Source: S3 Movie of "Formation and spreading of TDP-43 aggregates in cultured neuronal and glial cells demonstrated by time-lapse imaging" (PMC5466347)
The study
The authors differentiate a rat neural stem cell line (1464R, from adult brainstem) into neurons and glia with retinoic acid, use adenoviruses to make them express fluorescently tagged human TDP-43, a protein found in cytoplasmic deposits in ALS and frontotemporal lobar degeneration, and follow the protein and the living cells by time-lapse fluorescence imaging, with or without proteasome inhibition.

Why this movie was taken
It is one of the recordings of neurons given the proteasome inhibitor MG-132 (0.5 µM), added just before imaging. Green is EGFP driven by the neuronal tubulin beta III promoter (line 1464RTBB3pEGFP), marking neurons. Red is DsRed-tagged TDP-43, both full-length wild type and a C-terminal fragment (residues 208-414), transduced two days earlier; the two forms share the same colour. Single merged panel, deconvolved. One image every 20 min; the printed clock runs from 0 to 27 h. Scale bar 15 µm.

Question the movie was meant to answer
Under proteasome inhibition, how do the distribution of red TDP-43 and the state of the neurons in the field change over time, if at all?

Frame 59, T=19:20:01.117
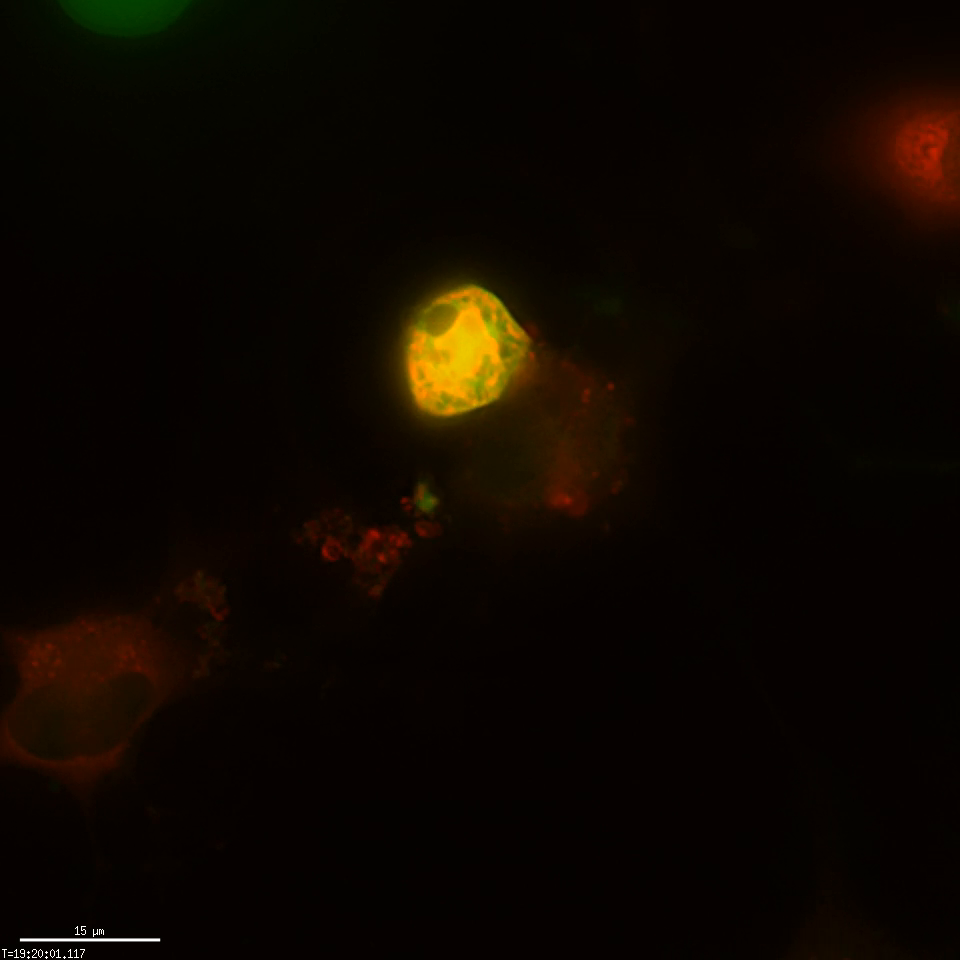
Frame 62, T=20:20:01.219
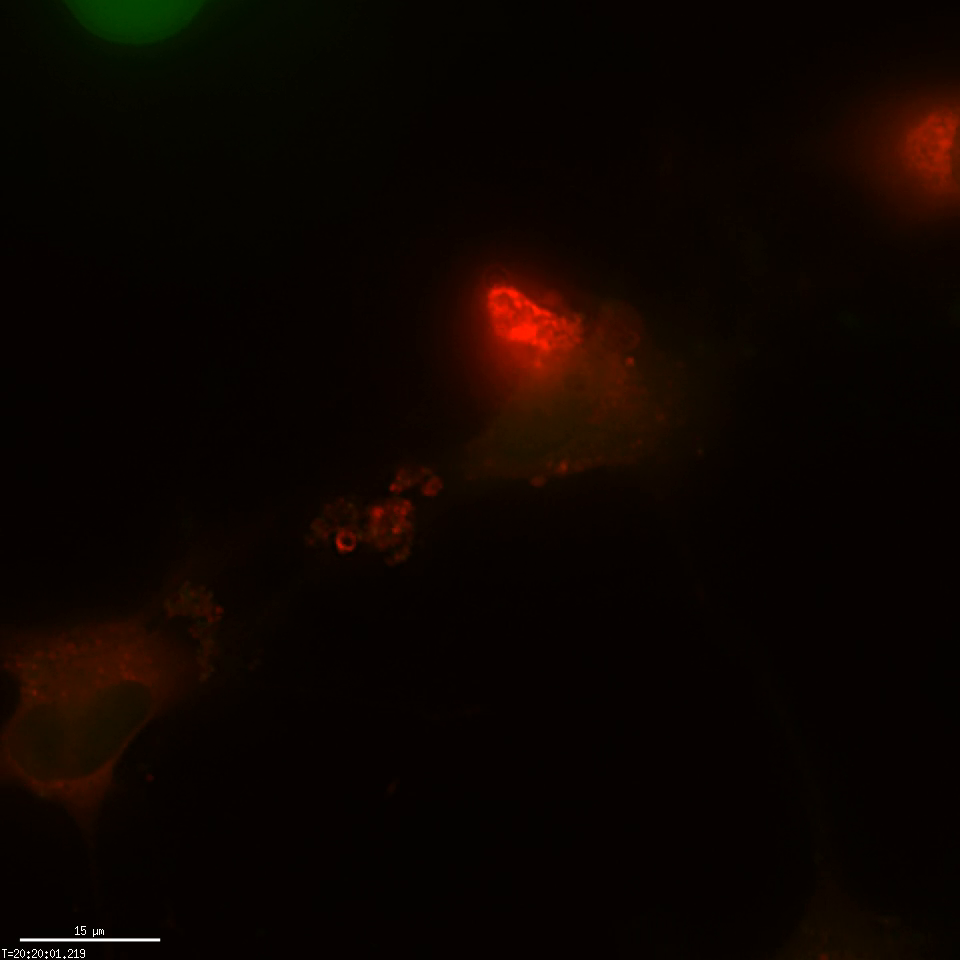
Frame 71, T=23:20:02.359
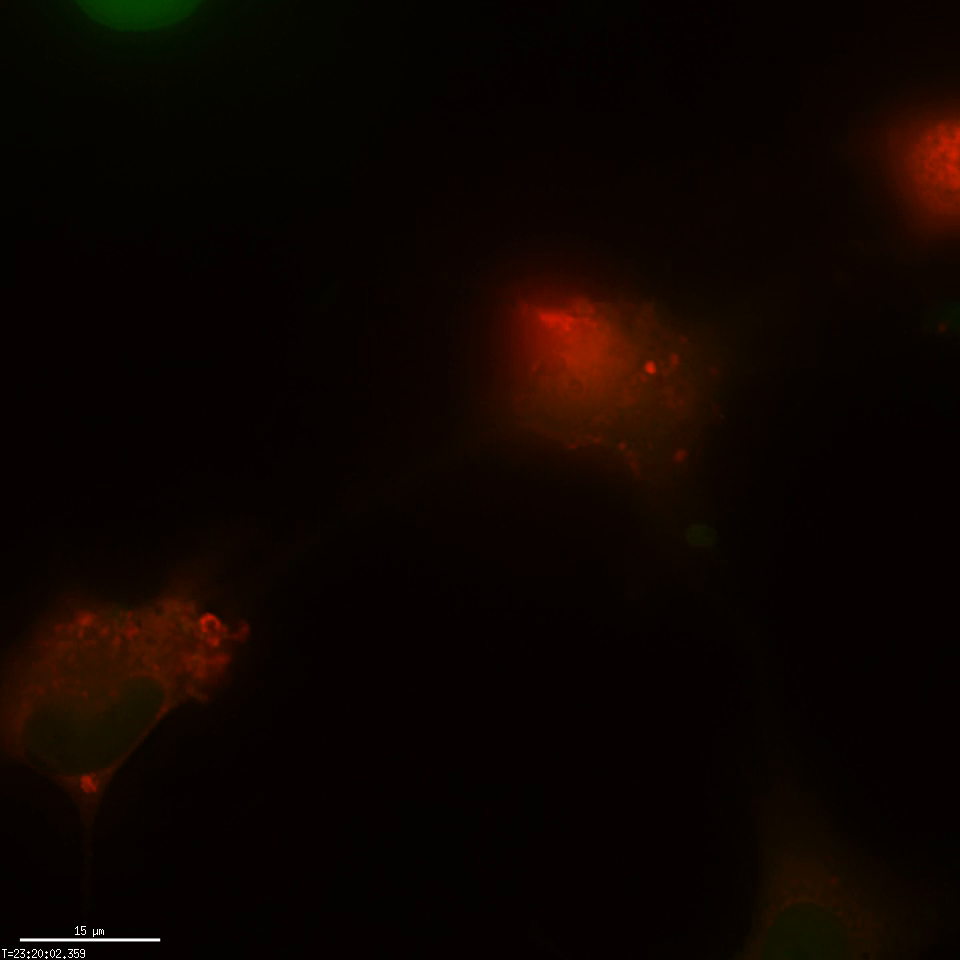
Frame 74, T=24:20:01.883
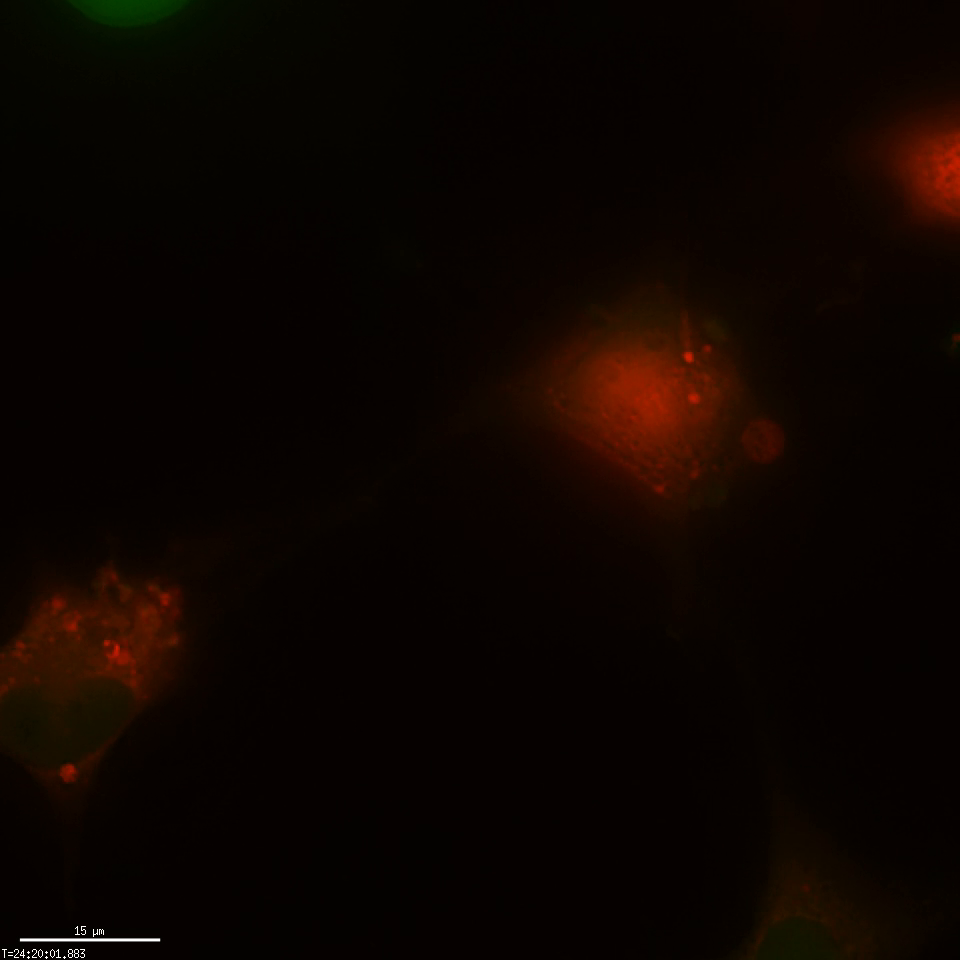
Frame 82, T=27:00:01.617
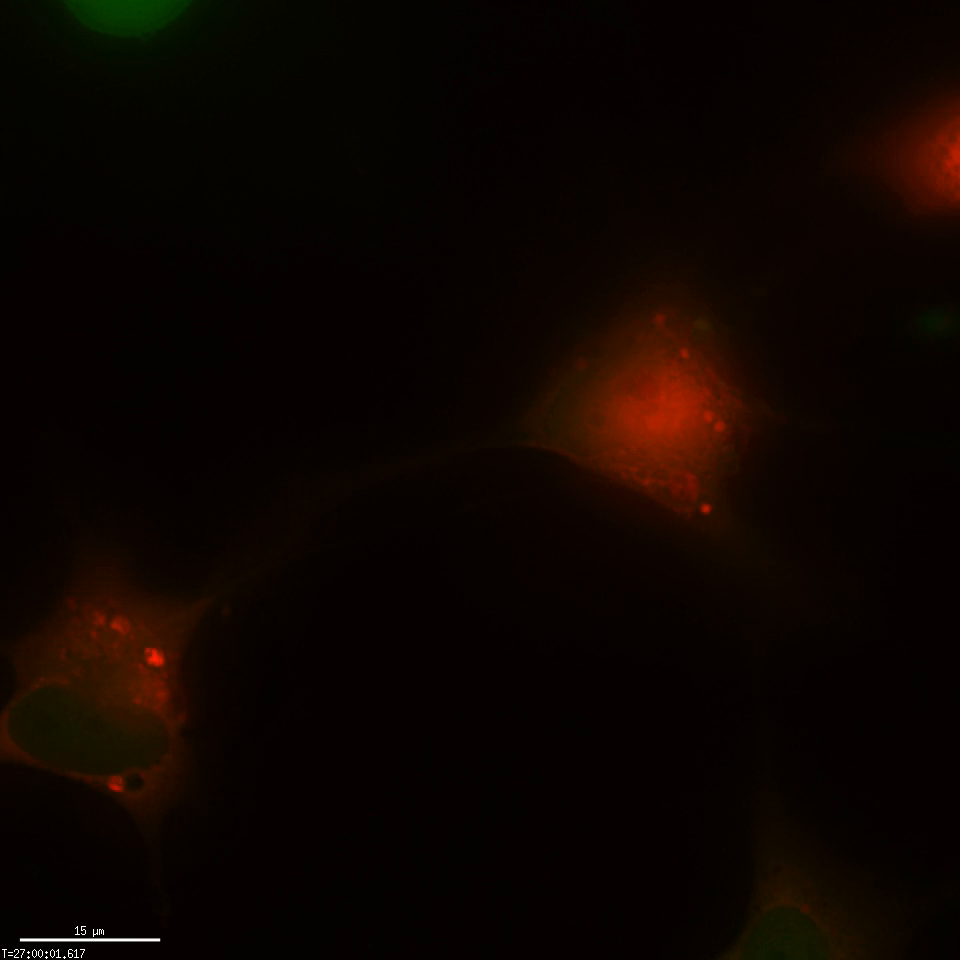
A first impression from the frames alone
A living neighbour appears to haul in distant neurite debris and condense it into a bright TDP-43 body. Seen: the debris moves as a group to the granular neighbour while that cell's nucleus hardly moves, lies inside its outline by 24:20, and later condenses into a bright body that travels with the cell. Faint granular material bridges cell and debris beforehand. Inference: the cell probably reaches out with thin processes and engulfs the debris, although it is itself under MG-132 and already has cytoplasmic TDP-43. It is a possible route of TDP-43 transfer; surface carriage is not excluded.

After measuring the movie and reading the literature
Living cell reels in and swallows neuron debris
After one neuron dies, one neighbouring cell draws in a clump of its fluorescent debris from about 20 micrometres away and appears to swallow it, and a bright spot then forms there, an event the authors' own figure already marks with arrows.

First, what could not be tested: internalisation, the pulling mechanism and the origin of the late bright body need z-stacks, a membrane marker and two tags. This movie has one plane and one red tag. Everything below rests on one cluster and one recipient, plus one event in another movie.

When the central EGFP neuron dies at about 11-13 h it leaves a rounded corpse and a trail of vesicles. A dimmer neighbour at the left, with little EGFP and red cytoplasm, survives to 27 h.

The reported movement is there. From about 16 to 20 h cell and debris move apart (23.8 to 34.9 µm). Then the direction reverses: a ring in the cluster covers about 20 µm in 2 h 40 min, 6 µm of it in one jump, while the nucleus shifts about 1.4 µm. Field drift is at most about 1.4 µm. The nearest fragments join first, the bright cluster second. After a rebound at frame 72 the cluster lies within the outline by 24 h, and by 26 h no separate clump is seen at the edge. A clump in the arrived material then rounds into a compact body that stays with the cell.

The last step is weaker. The cell had red granules from frame 46, and another bright body lies under its nucleus from frames 65-66, before the cluster arrives. So uptake is likely (about 75%), but that the debris became the bright body is inferred from position and time only. Loss of green does not mark uptake: the ring loses most EGFP between frames 49 and 50 with red unchanged.

In S1, without MG-132, a neuron dies and a speckled red particle later sits in an EGFP-dark hole inside a neighbour with little red, shrinking to about 1.2 µm. That fits ordinary corpse clearance without proteasome inhibition, though the green deficit fades as it shrinks and its arrival was not in focus. The other 4 of 5 movies, only sampled, gave no clear case; in S6 debris stays uningested.

The paper already reports the finding. Fig 4d uses this movie, with an arrow following this cluster into this cell and ending on the bright spot, and the text calls it uptake. Fig 8 tests uptake with orthogonal views and separate colours. The authors concede it may not depend on TDP-43. Gathering of dead cells by processes was filmed earlier in stem-cell-derived cultures, and corpse uptake as a route for tau is known.

What remains is small: distance and speed, the two-step order, the earlier bright body, the S1 case, and doubt whether the EGFP-poor left recipient is the 'EGFP-positive neuron' of the legend.

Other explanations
1. Debris carried on or under the cell and gathered by membrane flow: about 20%. For: single plane, no z. Against: no fragments left outside, S1 hole.
2. Recoil of the dead neurite or passive drift: about 5%. For: the 6 µm jump at f62-63. Against: drift about 1.4 µm, directed movement for hours.
3. (About the bright body only, not uptake) body formed from the recipient's own TDP-43 under MG-132: 30-35%. For: own granules from f46 and the pole body by f66, before arrival. Against: the late body arises within newly arrived material.
4. (Bright body only) seeding of recipient TDP-43 by debris: about 10%; not testable, both red.
5. Red autofluorescence of dead material, which the Methods warn of: unlikely as the sole source because ring green was low (about 11) while red stayed at about 55.

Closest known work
Nearest: PMC5466347 (the source, opened): the same event, arrowed in Fig 4d and interpreted as uptake.
PMC3312890 (opened by keyword): in stem-cell-derived mouse neural cultures astrocyte processes adhere to dead cells, gather them to the cell body and engulf them; its Video S5 legend describes a neuron pulling a dead cell to its body and then dying. Differs: no TDP-43, recipients identified by shape.
PMC10276914 (opened by keyword): human astrocytes ingest neuronal corpses, store them and pass on tau. Differs: tau, astrocytes.
PMC7667883 (abstract only): astrocytes extend processes to engulf microglial debris.
Left as new: only measurements of this one event and the single S1 case.

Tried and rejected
Ring tracker slipped at f63; hand readings used. Integrated red in the cell-plus-debris window rises 1.87e6 to 2.24e6 (f62-70) then stays 2.16-2.36e6, but debris enters the window during the rise, so it proves neither transfer nor compaction. Number of bright peaks in the cell rises (5 in f62, 10 in f82), partly because the measuring mask was widened and debris arrived. S1 body following failed after f145. Searches for neural precursors as phagocytes found nothing relevant.

